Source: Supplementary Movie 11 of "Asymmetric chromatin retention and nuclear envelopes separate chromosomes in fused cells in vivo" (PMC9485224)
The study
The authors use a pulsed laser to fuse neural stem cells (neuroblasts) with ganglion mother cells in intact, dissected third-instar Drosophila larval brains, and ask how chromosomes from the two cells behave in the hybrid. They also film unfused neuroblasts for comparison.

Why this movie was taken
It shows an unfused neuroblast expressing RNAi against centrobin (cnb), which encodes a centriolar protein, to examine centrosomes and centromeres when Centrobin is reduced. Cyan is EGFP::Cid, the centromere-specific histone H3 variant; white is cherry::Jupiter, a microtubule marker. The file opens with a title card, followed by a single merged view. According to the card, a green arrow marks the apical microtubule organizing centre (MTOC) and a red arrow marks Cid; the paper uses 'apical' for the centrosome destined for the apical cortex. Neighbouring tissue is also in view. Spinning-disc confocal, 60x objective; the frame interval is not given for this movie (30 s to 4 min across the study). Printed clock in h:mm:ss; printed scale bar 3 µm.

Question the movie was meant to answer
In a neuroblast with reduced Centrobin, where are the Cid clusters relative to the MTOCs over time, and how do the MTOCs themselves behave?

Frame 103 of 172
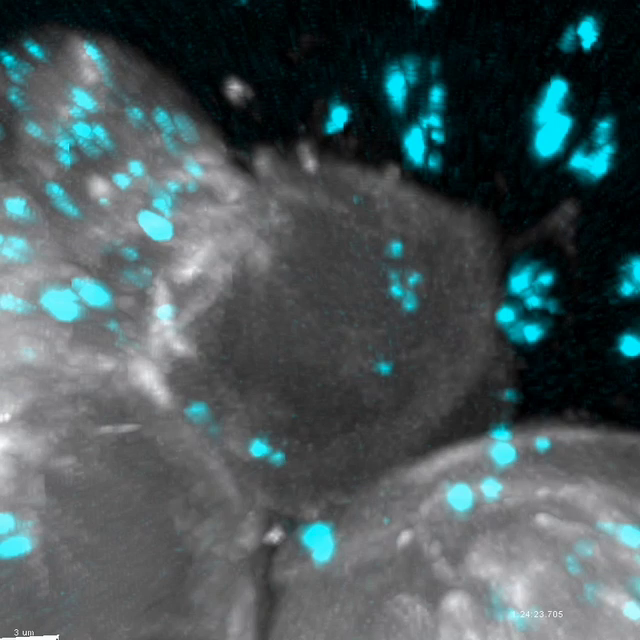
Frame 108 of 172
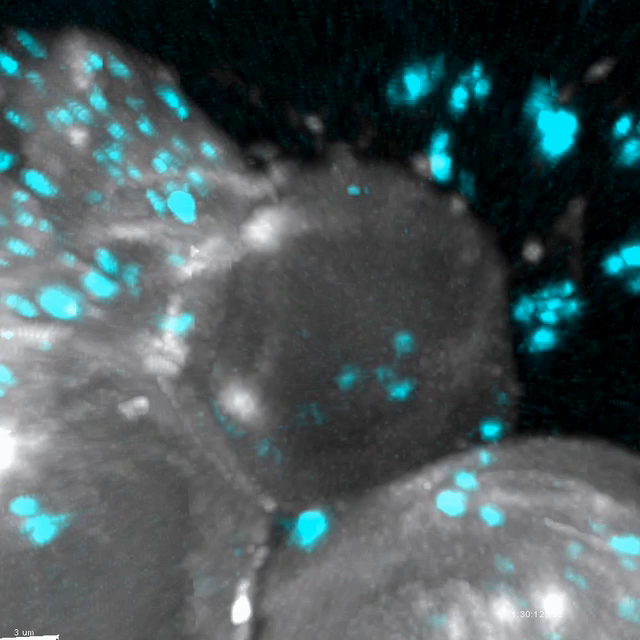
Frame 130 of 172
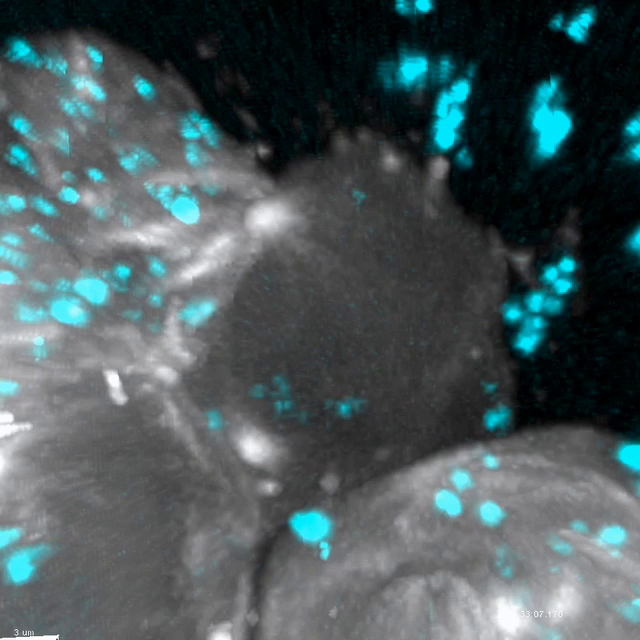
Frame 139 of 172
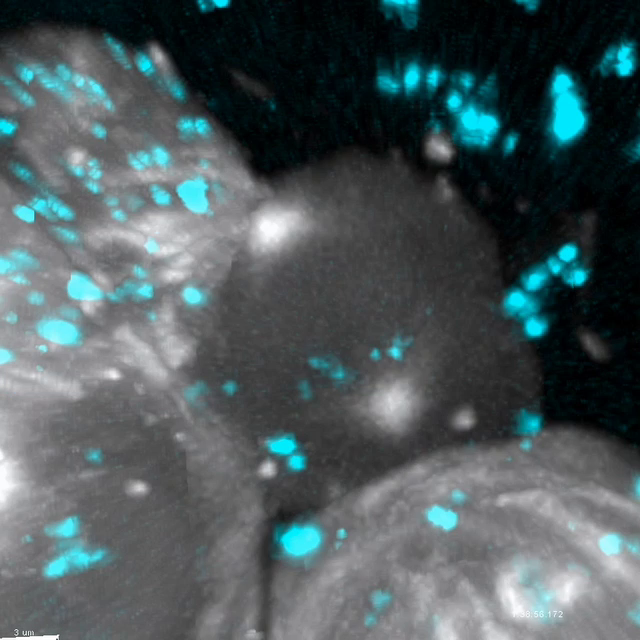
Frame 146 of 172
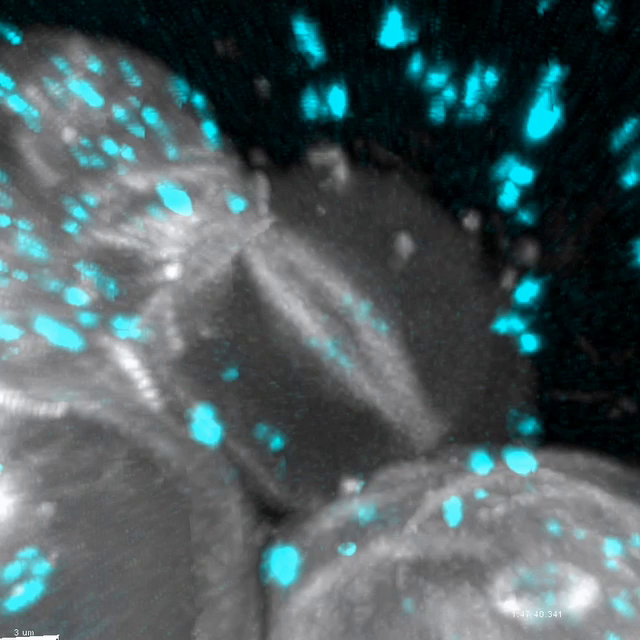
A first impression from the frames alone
One centrosome swings around the nucleus to the former basal side just before the spindle forms, while the other stays put. Seen: the two asters first lie along an axis clearly different from the previous division (108-137). The deeper one then moves about 6 µm in roughly three minutes (137-139), and by 142 the pair points along the later spindle axis. The marginal aster mostly follows tissue drift. Inference: alignment is achieved before spindle assembly by moving one centrosome, so the marginal one may be captured at the apical cortex while the other is pushed or pulled. This could be a late correction that replaces the missing interphase asymmetry.

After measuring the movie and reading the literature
Late centrosome swing before division, also in a control
In the one Centrobin-reduced fly neural stem cell examined, one microtubule aster moves about 5.6 µm in three minutes to line up the coming spindle, but the other aster moves too, and the one normal cell that could be measured makes a slower move of similar net size.

What could not be tested comes first. The movie is a 2D view of one Centrobin-reduced neural stem cell sampled every 174.5 s, without cortex, centriole or motor markers. No second unfused cell of this genotype was available. Cause and force are therefore untested.

Normally one centrosome keeps an apical aster between divisions while the other moves basally and matures as mitosis nears (review). With Centrobin reduced the apical interphase aster is lost (source). The first reader saw one aster swing basally just before the spindle formed while the other stayed put, and proposed a late correction.

The swing is real in this cell (1 of 1). The line joining the asters lies at 99-90° from frame 106 to 137, then 55° and 45°. The deep aster moves 5.6 µm in one step, against 0.35 µm for the best tissue landmark. The spindle then lies at 47-50° by eye, or 42-62° by a threshold-dependent measure. The previous axis was about 27°, so it is not simply restored.

The contrast fails. The marginal aster moves 1.7 and 2.1 µm, both asters turn in the same sense (about 31° and 50-62°), and the centromere cluster shifts with the deep aster. Some shared rotation is not excluded.

The control weakens the special reading. In 1 of 1 measurable wild-type cells the basal aster appears laterally and travels to the base: the axis turns from 32° to under 1° in 5 min 40 s, with 5.2 µm net basal and 1.8 µm apical movement and 0.5-0.7 µm tissue drift. Two other movies opened were not testable. Against my reading, the wild-type move is slower (at most about 3.0 µm and 16° in 3 min), turns less in total and keeps aster separation constant, whereas here separation shrinks from 11.8 to 8.5 µm. One cell against one cannot settle whether genotype matters.

Fig. 4d appears to include this event, with the basal arrowhead left at 6:00 and at the bottom at 12:00; Fig. 4a shows the wild-type version. Neither text nor plots measure it. Fig. 5 and Supplementary Fig. 7 draw centrosome tracks only for hybrids, and Supplementary Fig. 6 has no Centrobin-reduced cells. The rebuttal mentions that the apical centrosome 'rotates' in cnb RNAi.

Best inference: ordinary late positioning of the basal-fated centrosome from an unusual start. What is left as new is the size and speed in one cell. Two relevant primary papers could not be opened, so earlier reports remain unchecked.

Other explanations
(1) Partial shared rotation of nucleus plus asters, about 20%. For: both asters turn in the same sense and Cid follows; a reviewer proposed nuclear rotation in cnb RNAi. Against: unequal turns and shrinking separation; the authors answer that they saw no nuclear-envelope rotation. Not excluded.

(2) A late correction specific to reduced Centrobin, with capture of one aster at the apical cortex and pushing or pulling of the other (first reader), about 10%. For: the larger, faster step. Against: a similar net move in wild type; the marginal aster is not stationary. Mechanism untestable here.

(3) Drift, change of depth or tilt, or identity swap between 2.9 min frames, about 5%. The best landmark moved far less than 5.6 µm. Depth change may explain the shrinking separation.

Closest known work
Nearest opened outside the source: PMC5419478 (review). Same: the mother centrosome migrates basally, is stabilised there and regains PCM as mitosis nears; without Pins the apical one also wanders and orientation is randomised. Differs: the passages read describe no fast move after both asters are bright, and no cnb RNAi swing.

PMC9485224 (source, opened): shows the event in Fig. 4d, does not measure it. What is left as new is only the measured size and speed in one cell.

PMC7433902: abstract opening only; molecular Polo/Centrobin asymmetry, not this movement.

PMC2835941 and PMC3072095: tried, not in the open collection. Januschke 2013 (Centrobin) and Rebollo 2007 known only as citations. Whether they show this swing is unchecked.

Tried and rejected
Phase-correlation drift (locked to zero; rejected). NCC landmarks in dense tissue (poor scores; only the interface landmark used). Automatic spot finding in Movie 8 (picked tissue and the printed arrow; replaced by hand-seeded centroids). Automatic spindle axis (threshold dependent, 42-62°; reported as a range). Movies 2 and 13 as controls (not testable). Nuclear-envelope opening: the dark nucleus is clear at 137, hazy at 139, lost by 142, so the swing is late prophase or around opening; no finer claim possible.

